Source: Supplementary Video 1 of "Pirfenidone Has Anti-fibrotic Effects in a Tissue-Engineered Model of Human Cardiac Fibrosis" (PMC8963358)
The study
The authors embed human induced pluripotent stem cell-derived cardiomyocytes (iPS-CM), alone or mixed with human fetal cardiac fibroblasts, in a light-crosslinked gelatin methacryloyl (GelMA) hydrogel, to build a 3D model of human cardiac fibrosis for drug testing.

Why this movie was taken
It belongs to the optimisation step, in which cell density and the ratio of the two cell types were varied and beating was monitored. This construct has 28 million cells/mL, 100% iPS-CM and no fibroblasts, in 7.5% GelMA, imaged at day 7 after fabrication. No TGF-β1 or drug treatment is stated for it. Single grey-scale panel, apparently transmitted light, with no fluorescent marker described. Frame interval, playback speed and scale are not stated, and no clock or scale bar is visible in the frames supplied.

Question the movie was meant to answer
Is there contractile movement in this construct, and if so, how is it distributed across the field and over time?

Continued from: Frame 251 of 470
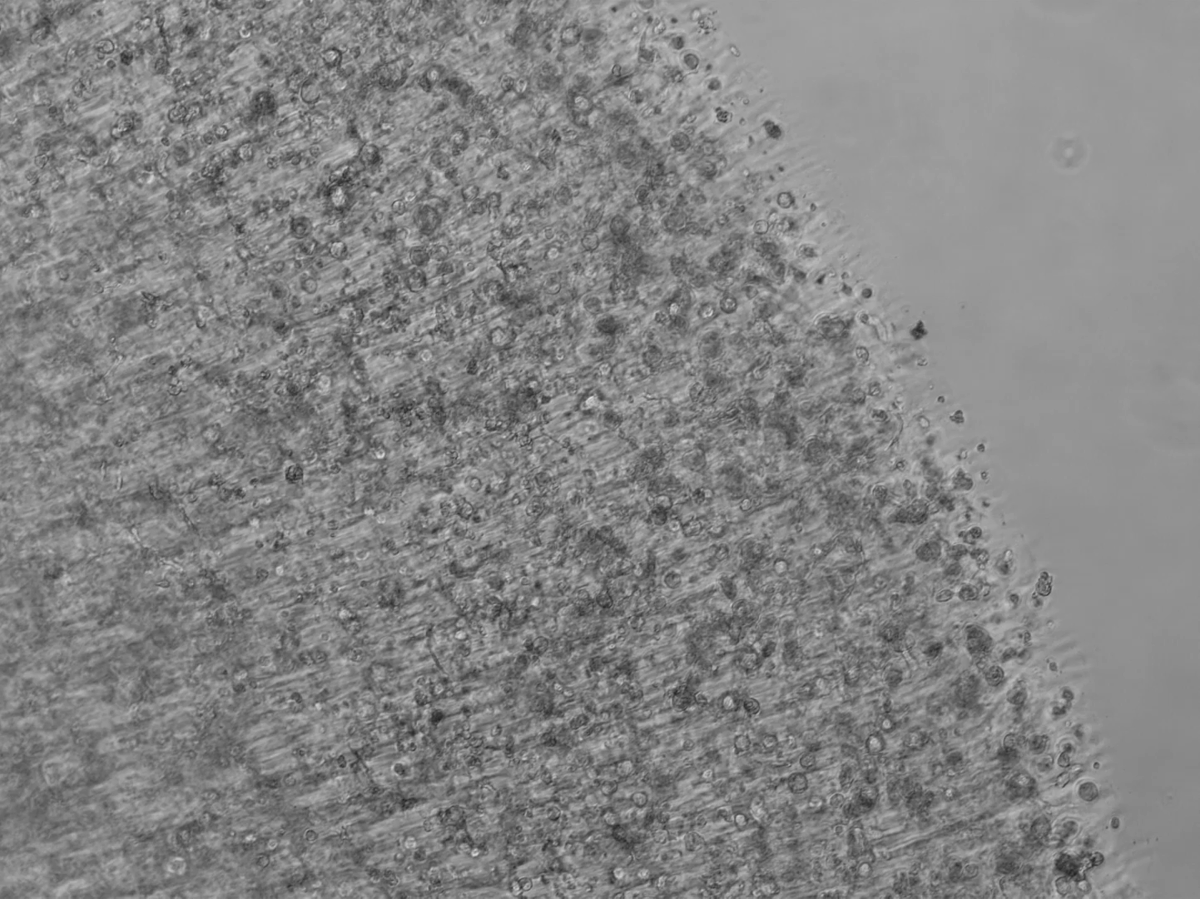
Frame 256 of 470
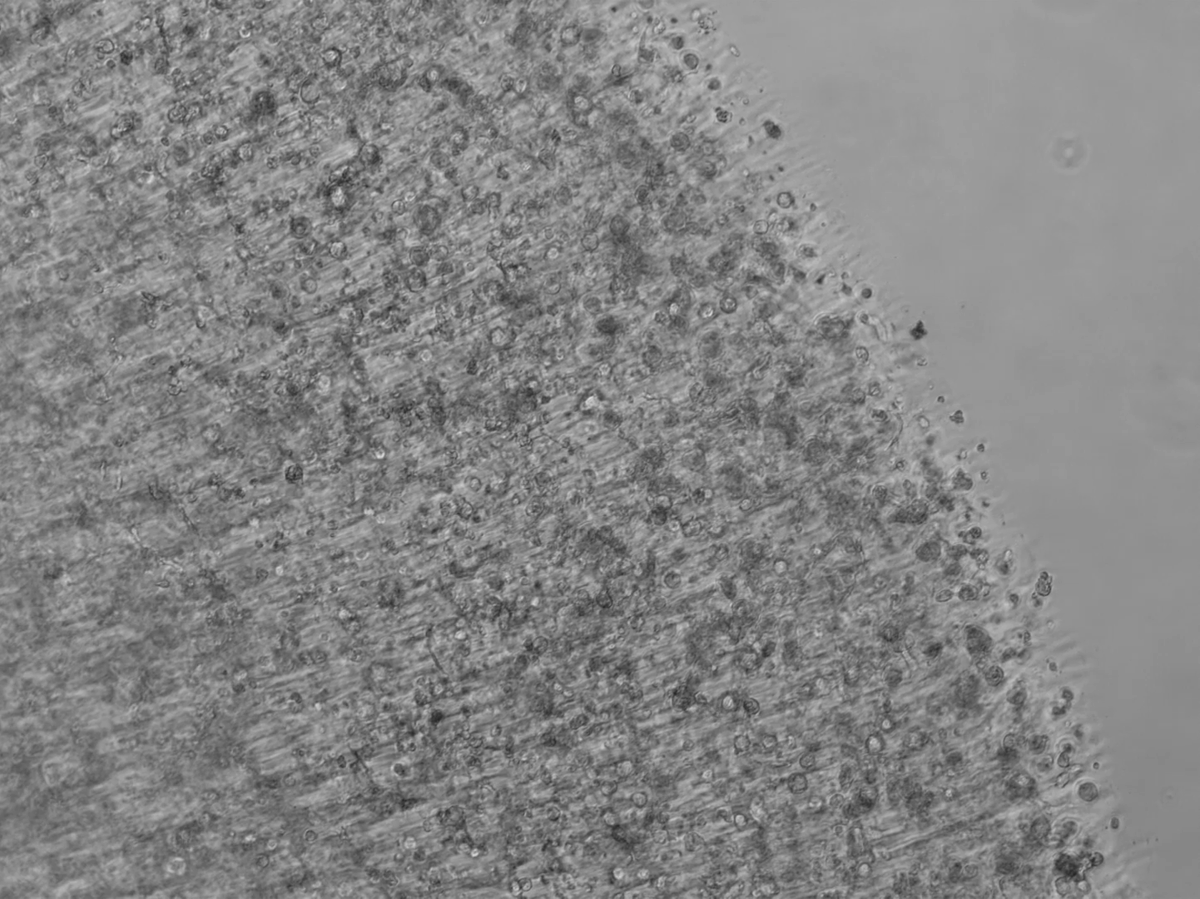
Most active cardiomyocyte groups simply hold their state across these few frames, but some change. The mid-interior clump starts its next contraction at about frame 254, and a handful of other sites begin to shorten while a few let go. Nothing happens along the whole border at once. The faint brightness changes that reach into the cell-free medium are not shortening.

The mixture of starts and releases in so brief a moment is what independent pacemakers would give. A coupled tissue would show nearly every site starting together, or none. The mid-interior clump was last shortened around frames 126 to 152, so it repeats after a rest of roughly a hundred frames. Such a regular return suggests a slow spontaneous rhythm rather than a random tug from a neighbour.

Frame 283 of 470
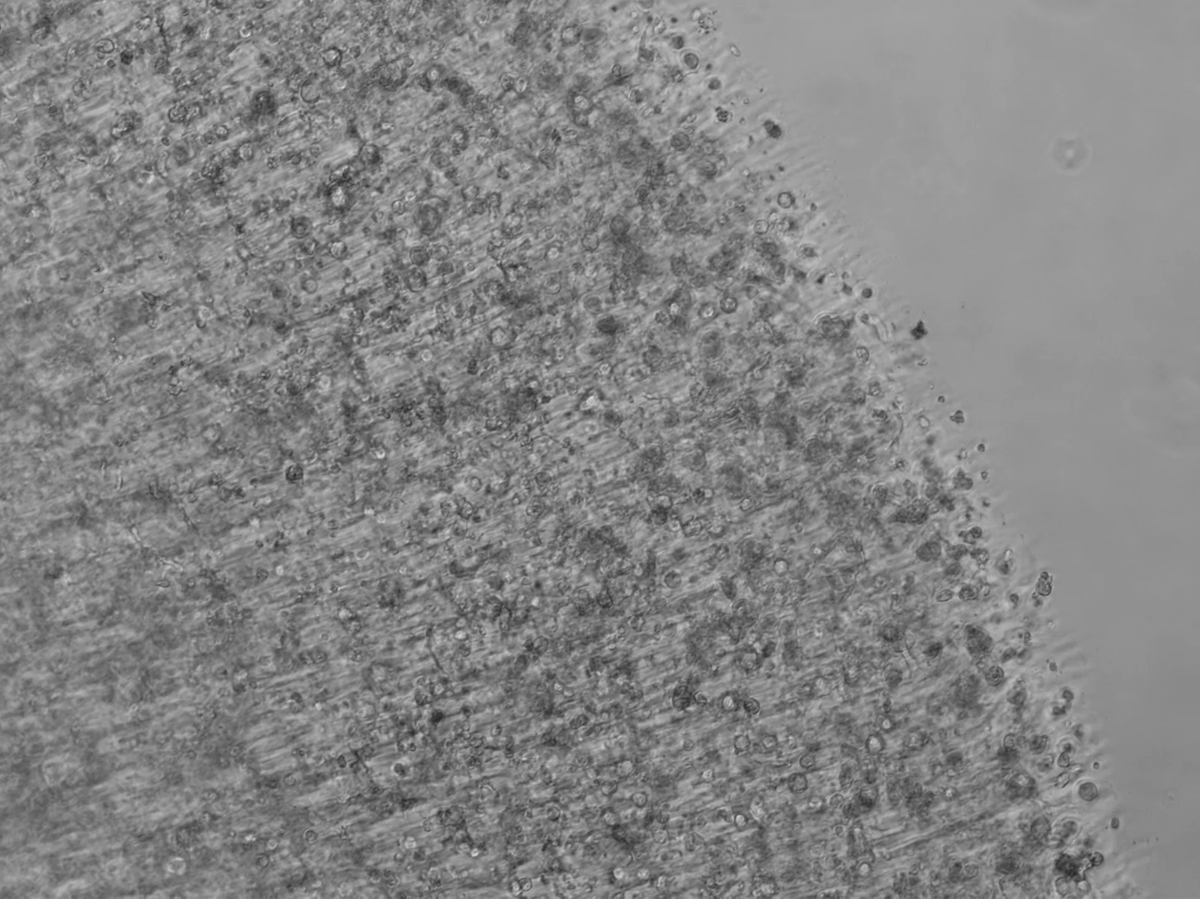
The mid-interior clump completes a contraction: it stays drawn in until about frame 278 and then recoils to its former position. A second active spot, about four cell diameters away, follows the same timing, so these two are among the few that seem linked. They may belong to one touching group, or one may drag the other through the gel. A beating patch elsewhere shortens and relaxes between about 256 and 282, and others start near 275.

Clumps are where cardiomyocytes are most likely to touch, and here at least some of them beat. In other work, two isolated cardiomyocytes synchronised their rhythms after they made physical contact (PMC3123623). Linked timing over a few cells, but not farther, fits small contacting islands separated by gel. Transmitted light cannot show whether gap junctions join them.

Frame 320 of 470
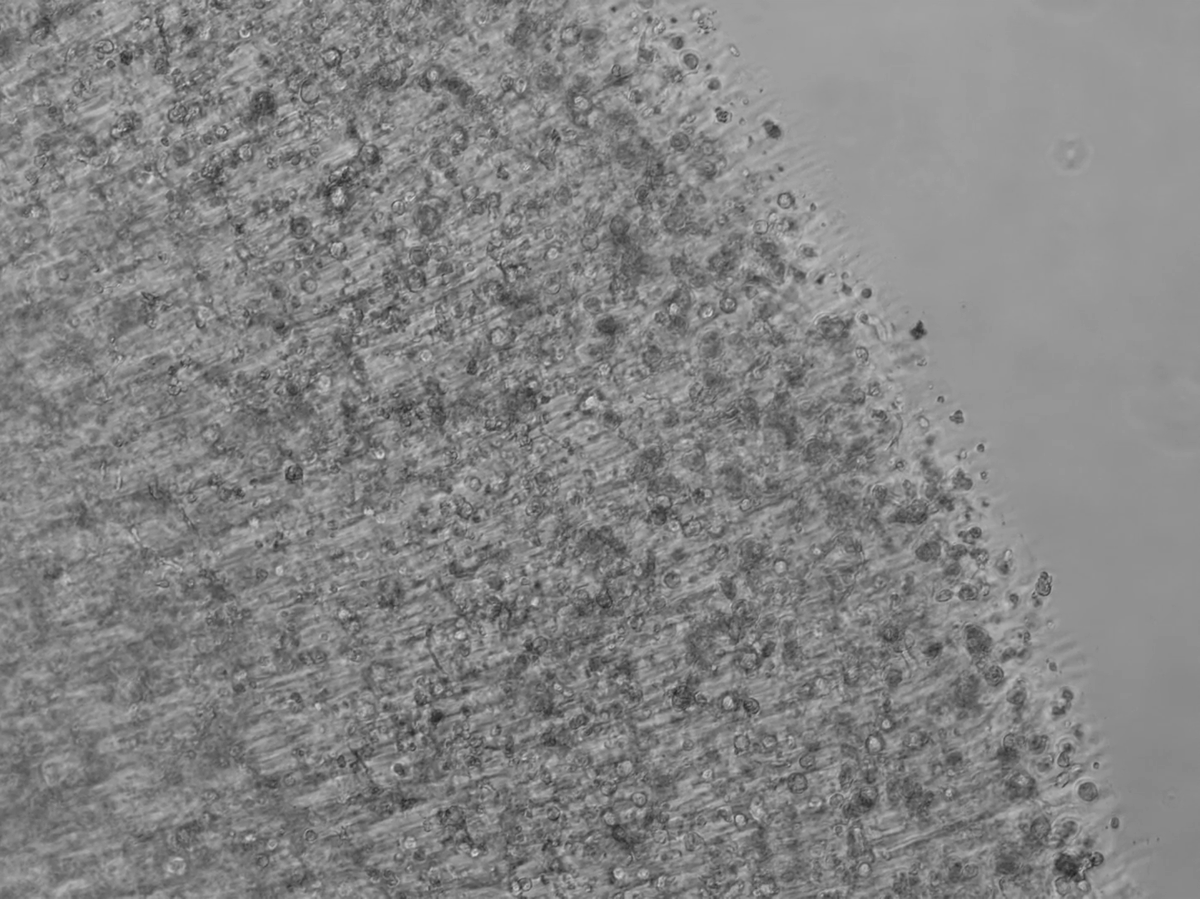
The cardiomyocytes continue as many separate pacemakers. The deep rounded pair shortens at about frames 283 to 306, a clump near the border at about 285 to 302, and the fastest patch, far inside the gel, twitches near 290 and is soon at rest. A rounded cell in the slow cluster shortens near 292 and is still held when the interval ends.

The near-coincidence of the first two says little, because their repeat times differ: roughly 110 frames for the pair and 54 for the clump. The fastest patch repeats about every 36 frames. Such a spread is expected of uncoupled cells; isolated human embryonic stem cell-derived cardiomyocytes had interbeat intervals averaging 1.57 s with a standard deviation of 1.18 s (PMC8178324). At ordinary video rate, which is not stated, the rhythms here would fall in a similar range of seconds.

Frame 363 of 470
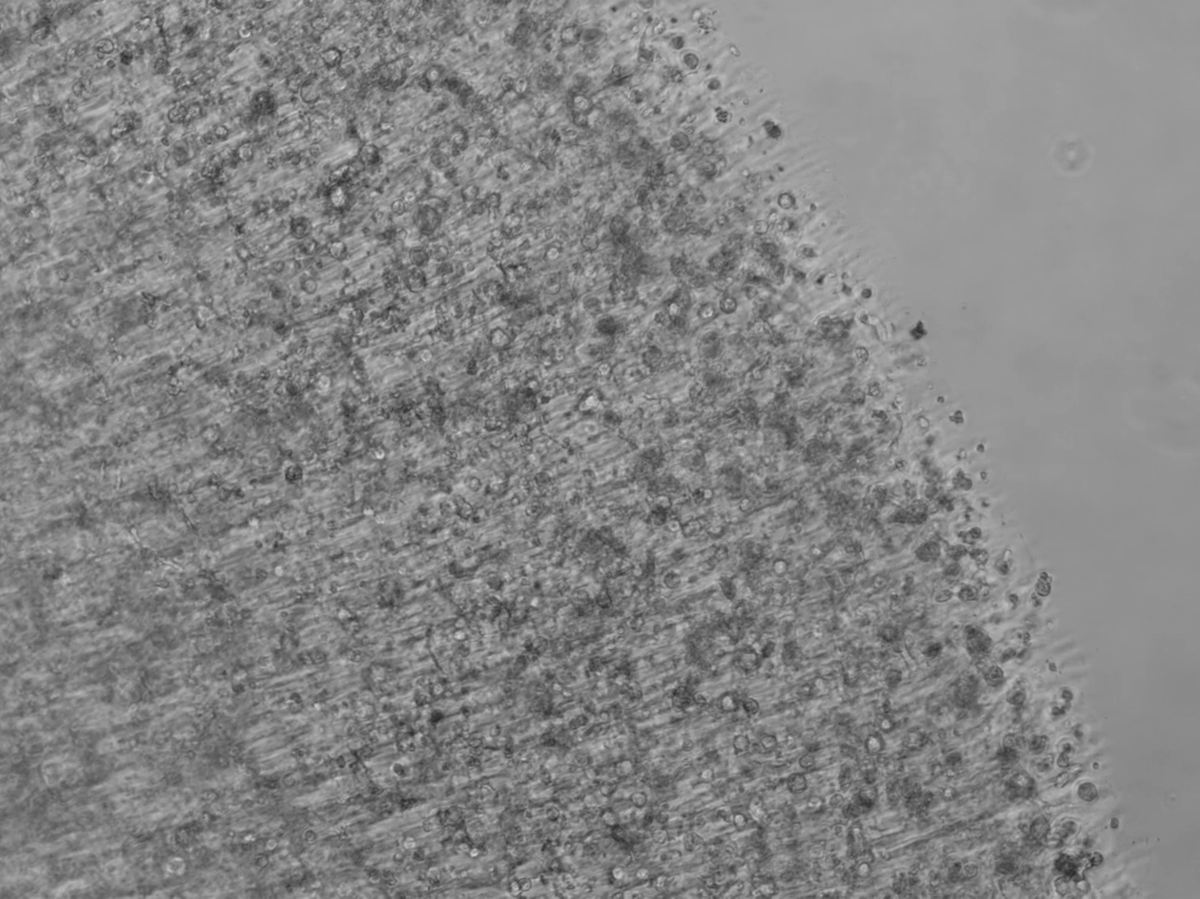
Cardiomyocyte groups contract and relax in turn across the field. A dark clump beside the border gives a short twitch at about frames 339 to 347, and another near the border shortens at about 340 to 356. The deep fast patch beats near 329 and starts again at about 362. The rounded cell in the slow cluster lets go at about 358 after a hold of some sixty frames.

So long a shortening contrasts with the fast patch, which is drawn in for only about ten frames. Slow calcium removal in an immature or stressed cell could keep myosin engaged for longer; a loosely attached cell creeping back through the gel could look similar. Because fast and slow cells share the same medium and temperature, a uniform cause such as cooling cannot explain the difference between them.

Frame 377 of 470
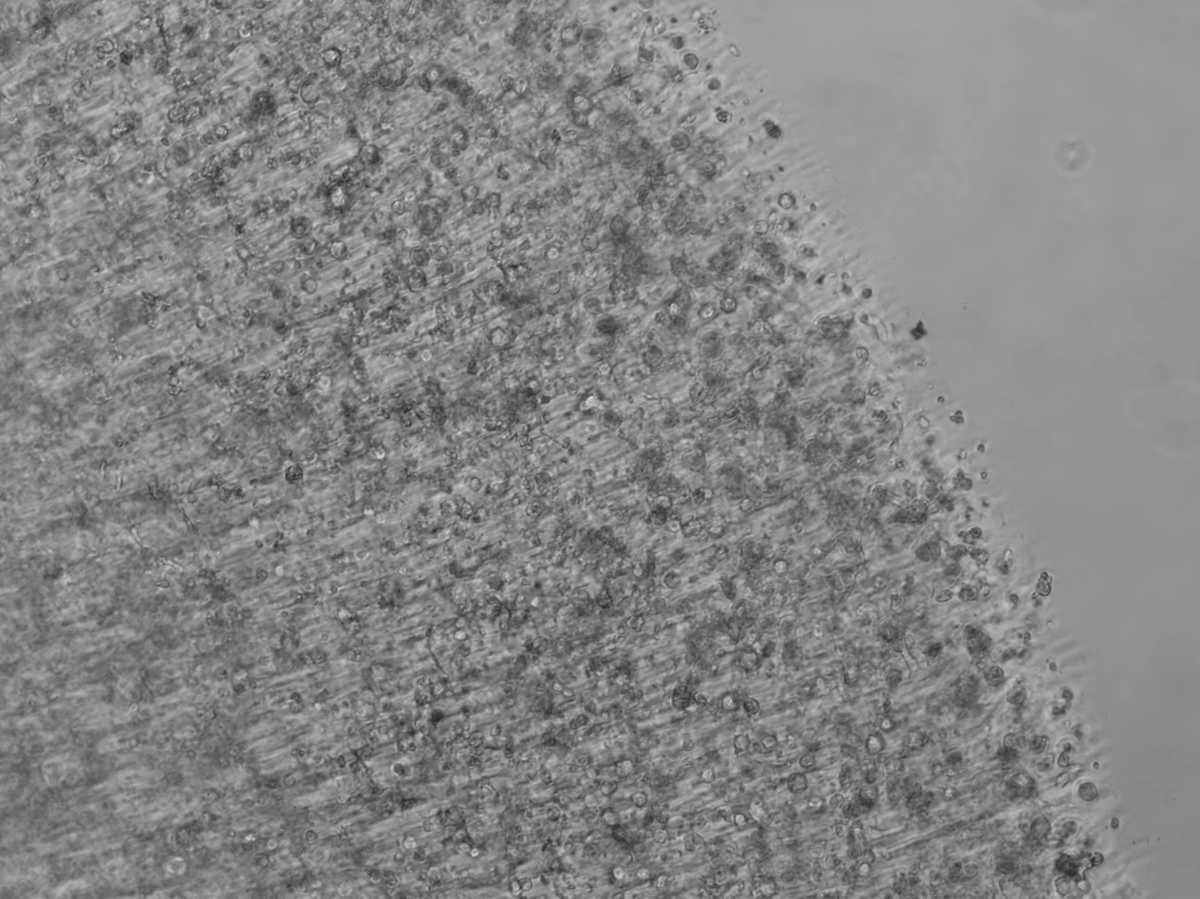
Within this short stretch some cardiomyocytes let go as others take up tension. The deep fast patch relaxes at about frame 373, and a near-border interior site completes a twitch at about 363 to 372. The mid-interior clump begins to shorten at about 376. Some others are already drawn in and remain so. No common front of movement crosses the gel.

Visible shortening also sets only a lower limit on force. A cardiomyocote held firmly by the crosslinked gel may develop tension while hardly changing length, so the strongest cells need not be those that move most. With sites firing at different times, each pulls against a mass of relaxed neighbours and gel. Their forces cannot add up, which probably explains why the construct as a whole does not move.

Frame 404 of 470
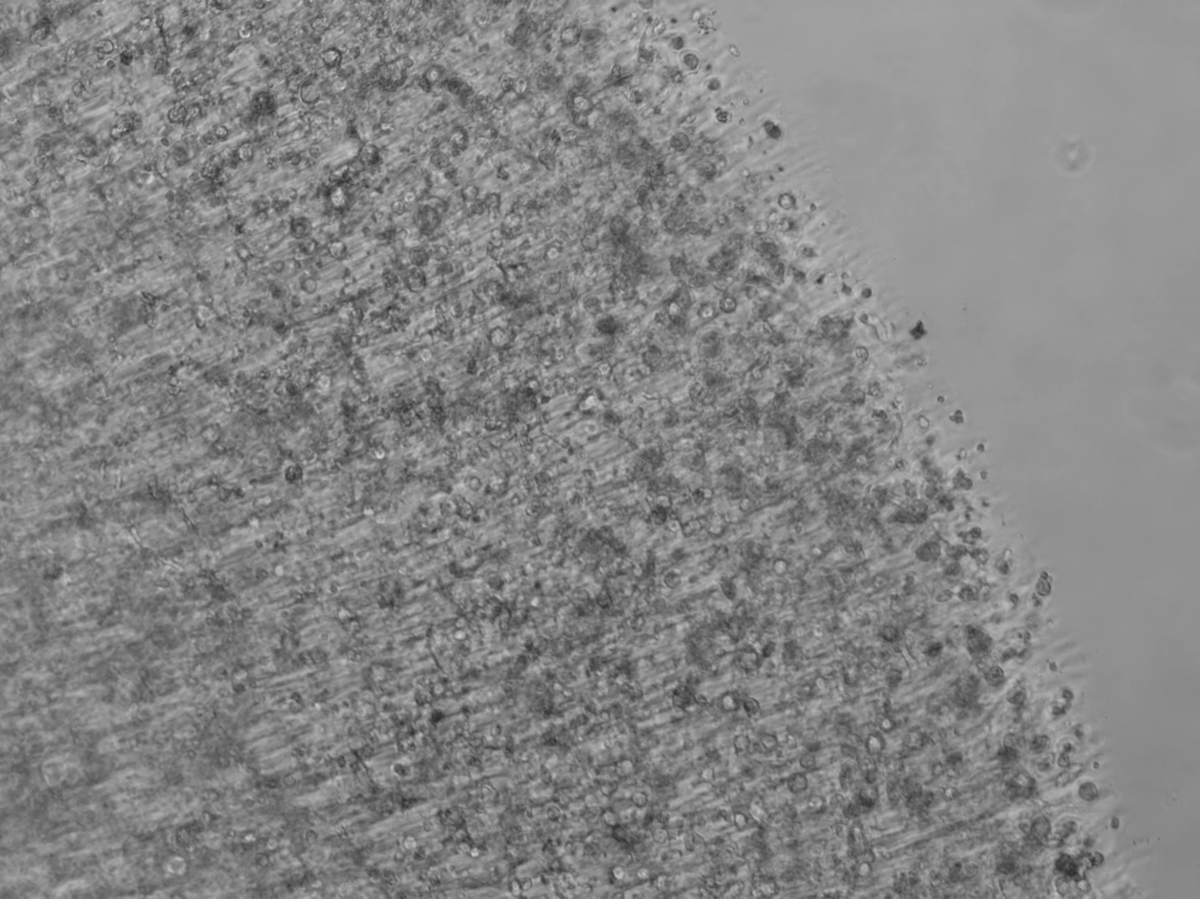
Beating remains local and scattered. The mid-interior clump and the cells facing it draw together until about frame 401 and then recoil, the fourth time this group has been seen shortened. The deep rounded pair starts to contract at about 387, the clump near the border at about 397 and the deep fast patch at about 398. The free border does not move inward with any of them.

The clump's contractions have come back at fairly even spacing, about 120 to 130 frames, which supports an intrinsic pacemaker. No displacement wave spreads from it, as would be expected if an action potential passed through well-coupled cells. The softer look of the whole interior at the end has no such local, inward pattern and is better explained by image quality or focus. Fabrication has at least left many cells alive and contractile.

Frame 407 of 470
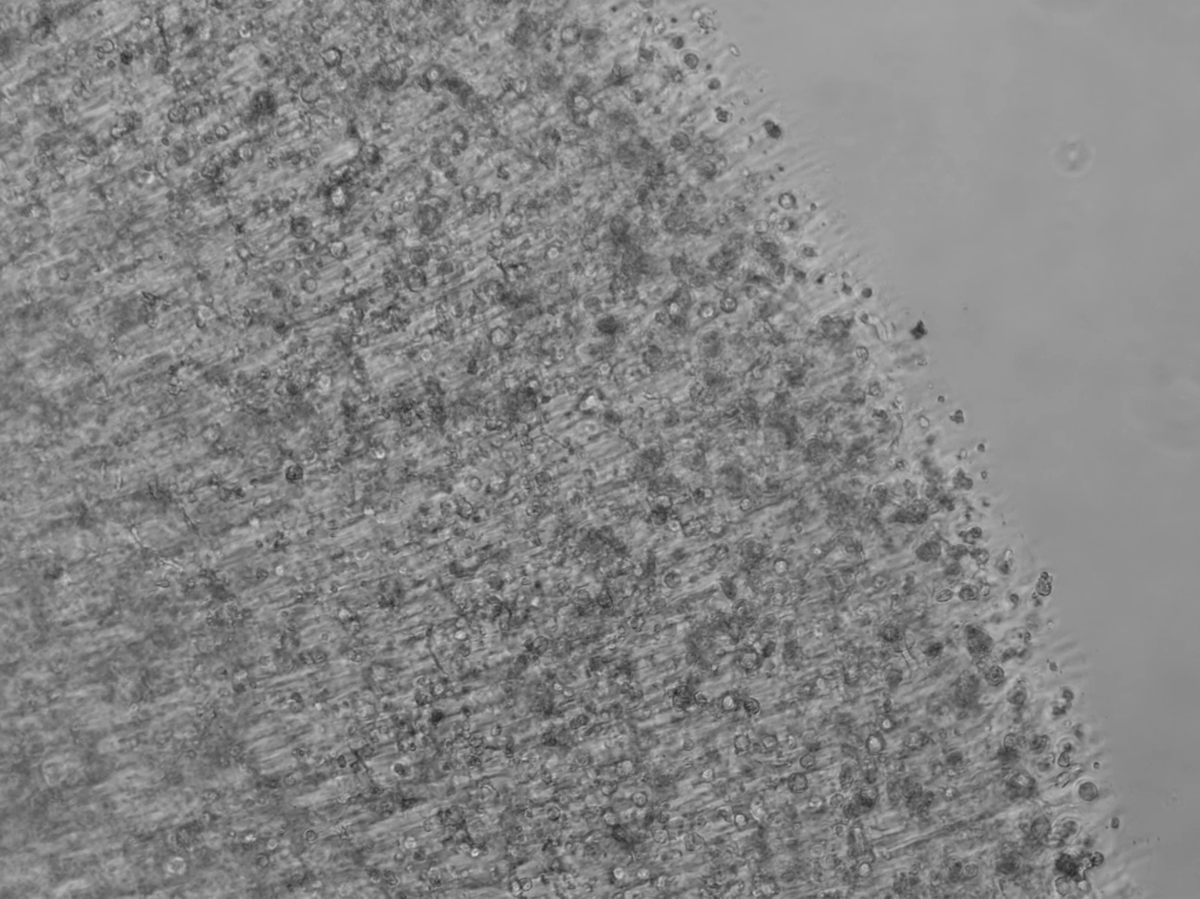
Across these three frames most cardiomyocyte groups keep the state they were in. The deep rounded pair and the clump near the border are still shortened, the mid-interior clump has relaxed, and only a few sites change: a dark clump beside the border begins its twitch at about frame 405, while another spot lets go.

The interior looks crisper at the end, but that change covers active and inactive cells alike and has no inward direction, so it is not relaxation after a shared beat. The interval is too short to judge a rhythm. It does show unlike phases side by side, with some groups contracted, some at rest and some just switching, as independent sites would be.

